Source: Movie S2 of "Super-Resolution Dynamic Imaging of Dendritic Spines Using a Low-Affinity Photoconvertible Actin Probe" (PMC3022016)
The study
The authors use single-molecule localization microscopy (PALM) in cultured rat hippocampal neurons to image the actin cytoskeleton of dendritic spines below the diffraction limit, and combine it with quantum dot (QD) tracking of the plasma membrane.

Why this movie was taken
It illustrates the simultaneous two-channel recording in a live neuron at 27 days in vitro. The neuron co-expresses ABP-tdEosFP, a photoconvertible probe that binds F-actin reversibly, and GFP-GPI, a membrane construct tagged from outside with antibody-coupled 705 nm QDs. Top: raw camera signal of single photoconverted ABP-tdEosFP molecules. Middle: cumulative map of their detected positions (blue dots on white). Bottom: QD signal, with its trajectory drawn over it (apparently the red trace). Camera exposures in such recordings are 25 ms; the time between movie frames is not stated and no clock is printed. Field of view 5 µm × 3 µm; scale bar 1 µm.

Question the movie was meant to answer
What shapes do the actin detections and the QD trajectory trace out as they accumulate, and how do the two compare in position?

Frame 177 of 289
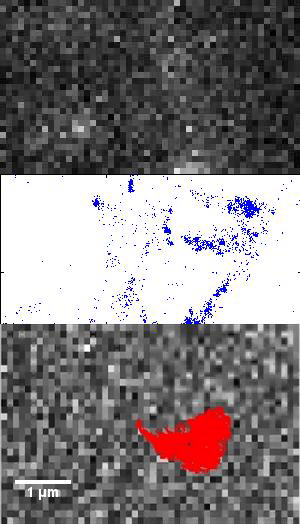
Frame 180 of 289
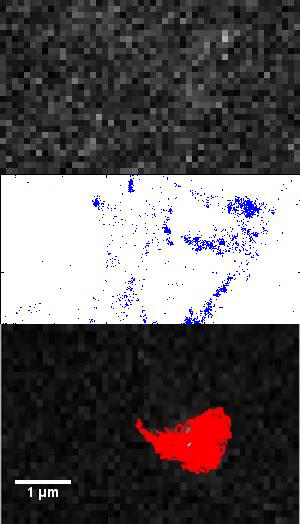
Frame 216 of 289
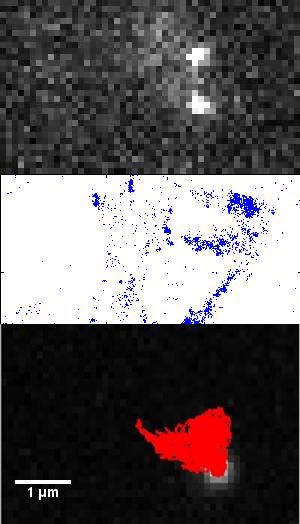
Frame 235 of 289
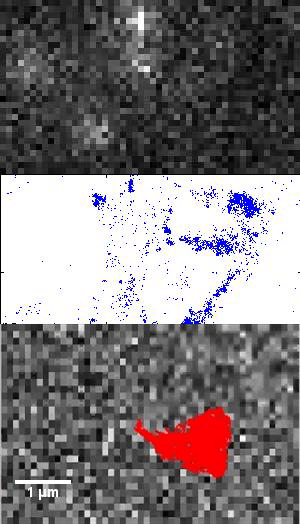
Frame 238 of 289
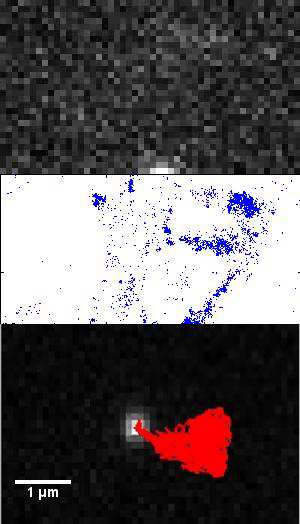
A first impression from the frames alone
Late QD dark spells often follow a visit to the narrow tip, so some may be defocus or exit rather than blinking. The QD is at the tip at 234 and dark at 235-236, at the tip at 237-238 and dark at 239, at or near the tip at 267-271 and dark at 272. In the dark frames 177 and 190 a brighter pixel also sits beside the tip, though this may be noise. Blinking should not depend on position. If the tip leads down a neck or round the back of a protrusion, the molecule could leave focus there and return, which would explain dark spells without a lengthening path and would mean the tip is a doorway, not a dead end. Counter-evidence: dark frames at 33-37 and 118-129 are not tied to the tip, and at 240 the QD reappears in the taper.

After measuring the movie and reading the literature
Dark spells at the tip are probably blinking
A single glowing particle on a nerve-cell membrane went dark four times right after being seen at one narrow tip of its path; with so few events, no large blur and 30 of 34 dark spells starting elsewhere, ordinary particle blinking is likelier than moving out of focus, though not proven.

A quantum dot attached to a membrane anchor wanders over a small patch with one narrow tip. The first reader saw it go dark after tip visits and asked whether the tip is a doorway out of focus. One movie and one dot can be examined, and the cause cannot be tested directly: that needs the full 25 ms record or 3D tracking.

The three late sightings are real: tip at 234, dark 235-236; tip at 237-238, dark 239; tip by 271, dark 272-273. A fourth follows an early visit (76, then 77). Frames 177 and 190 do not belong: before 177 the dot was at the opposite edge, no tip spot is seen before 190, and the bright pixels are noise. The counter-examples 33-37 and 118-129 are mostly lit.

The link with the tip is weak. Darkness follows 4 of 11 tip frames and 30 of 236 others (p=0.049). The excess lies in the half where the pattern was noticed (3 of 5 against 7 of 126); the first half has none (1 of 6 against 23 of 109). Including the taper gives p=0.22; a circular shift, p=0.04. There are about four visits.

Defocus should widen the spot and leave a halo. No large change is seen: all four last lit tip spots lie within the widths of 30 lit spots elsewhere, and from 270 to 271 the light falls about tenfold with little blur. Frame 238's light, spread two to four times wider and added to dark frames, was well above anything in the five late tip-dark frames. The dot is back at the tip in 237, and between 239 and 240 its path runs down the taper.

Two measurements go against plain blinking. The four last lit tip spots are slightly wider than the seven other tip spots (9.4 against 8.8 pixels, p=0.036), as defocus predicts; elsewhere onsets are no wider (4 against 30, p=0.47). The tip-dark frames also hold a faint excess at the tip, clearest at in-focus width (p=0.031), not significant against late dark frames. That suits a nearly dark dot in place, but faint blur is not excluded.

Thirty of 34 dark spells start elsewhere, quantum dots are known to blink, and neuronal tracking joins tracks across such gaps. Out-of-focus dots show widening rings instead. The paper's two dot figures plot no intensity or gaps, and its searched text does not raise them. I judge blinking plus small numbers likely, about 78%; an exit through the tip or a local effect on emission remains open.

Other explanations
1. Modest defocus at the tip (spot up to about 3x wider). For: 4 last lit tip spots slightly wider than 7 others (p=0.036); stated optical slice about 500 nm. Against: still within the normal range, and no halo of the expected strength in 5 of 5 tip-dark frames. About 5%.
2. Exit far out of focus or round the back between displayed frames, then return. For: late clustering; subsampled frames; width result. Against: same-tip return at 237. The halo test covers only up to 4x and is narrow for the faint 271 flux (0.39 against an injected minimum of 0.51). About 6%.
3. Position-dependent blinking or quenching at the tip. For: 4/11 against 30/236; weak in-place residual. Against: 72-76 lit, first half shows nothing. About 8%.
4. Display or tracking artefact: explains the bright pixels at 177 and 190, not the dark frames at noise level. About 3%.

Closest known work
Nearest: PMC2810327 (opened, passages): QDs on neuronal channels lose signal through blinking, and sub-trajectories before and after dark periods are joined. Same phenomenon; no test against position in the passages read. What would be left as new is only a tip-dependent rate, which rests on 4 events and is not established.
PMC3183067 (opened): same group, GFP-GPI QDs on neurites identified by blinking; astigmatic 3D tracking over about 400 nm. The method that would settle it.
PMC3497283 (opened, passages): QD intermittency review; environment dependence, so position-dependent blinking is possible.
PMC4630642 (opened, passages): out-of-focus QDs on cell membranes show widening ring patterns, trackable over 2 um depth; no such pattern seen here.
PMC4739495 (opened): GFP-GPI QD diffusion in spine necks; no such analysis in the passages read.

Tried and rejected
Free Gaussian fits in every frame: unreliable where the trace hides the spot, so widths were used only for exposed spots (45 frames). My first width comparison used last lit frames against a handful of spots elsewhere and missed frame 76 as an onset; a check compares onset with non-onset at the tip, and it went against me. Trace pixels added during dark frames as proof the QD was at the tip: at 236 near compression noise; the advance at 272 is clear but may predate the dark exposure. Dark thresholds 7.6, 8.5 and 10.5 with three tip limits: full-movie p from 0.007 to 0.22; the first half never significant.

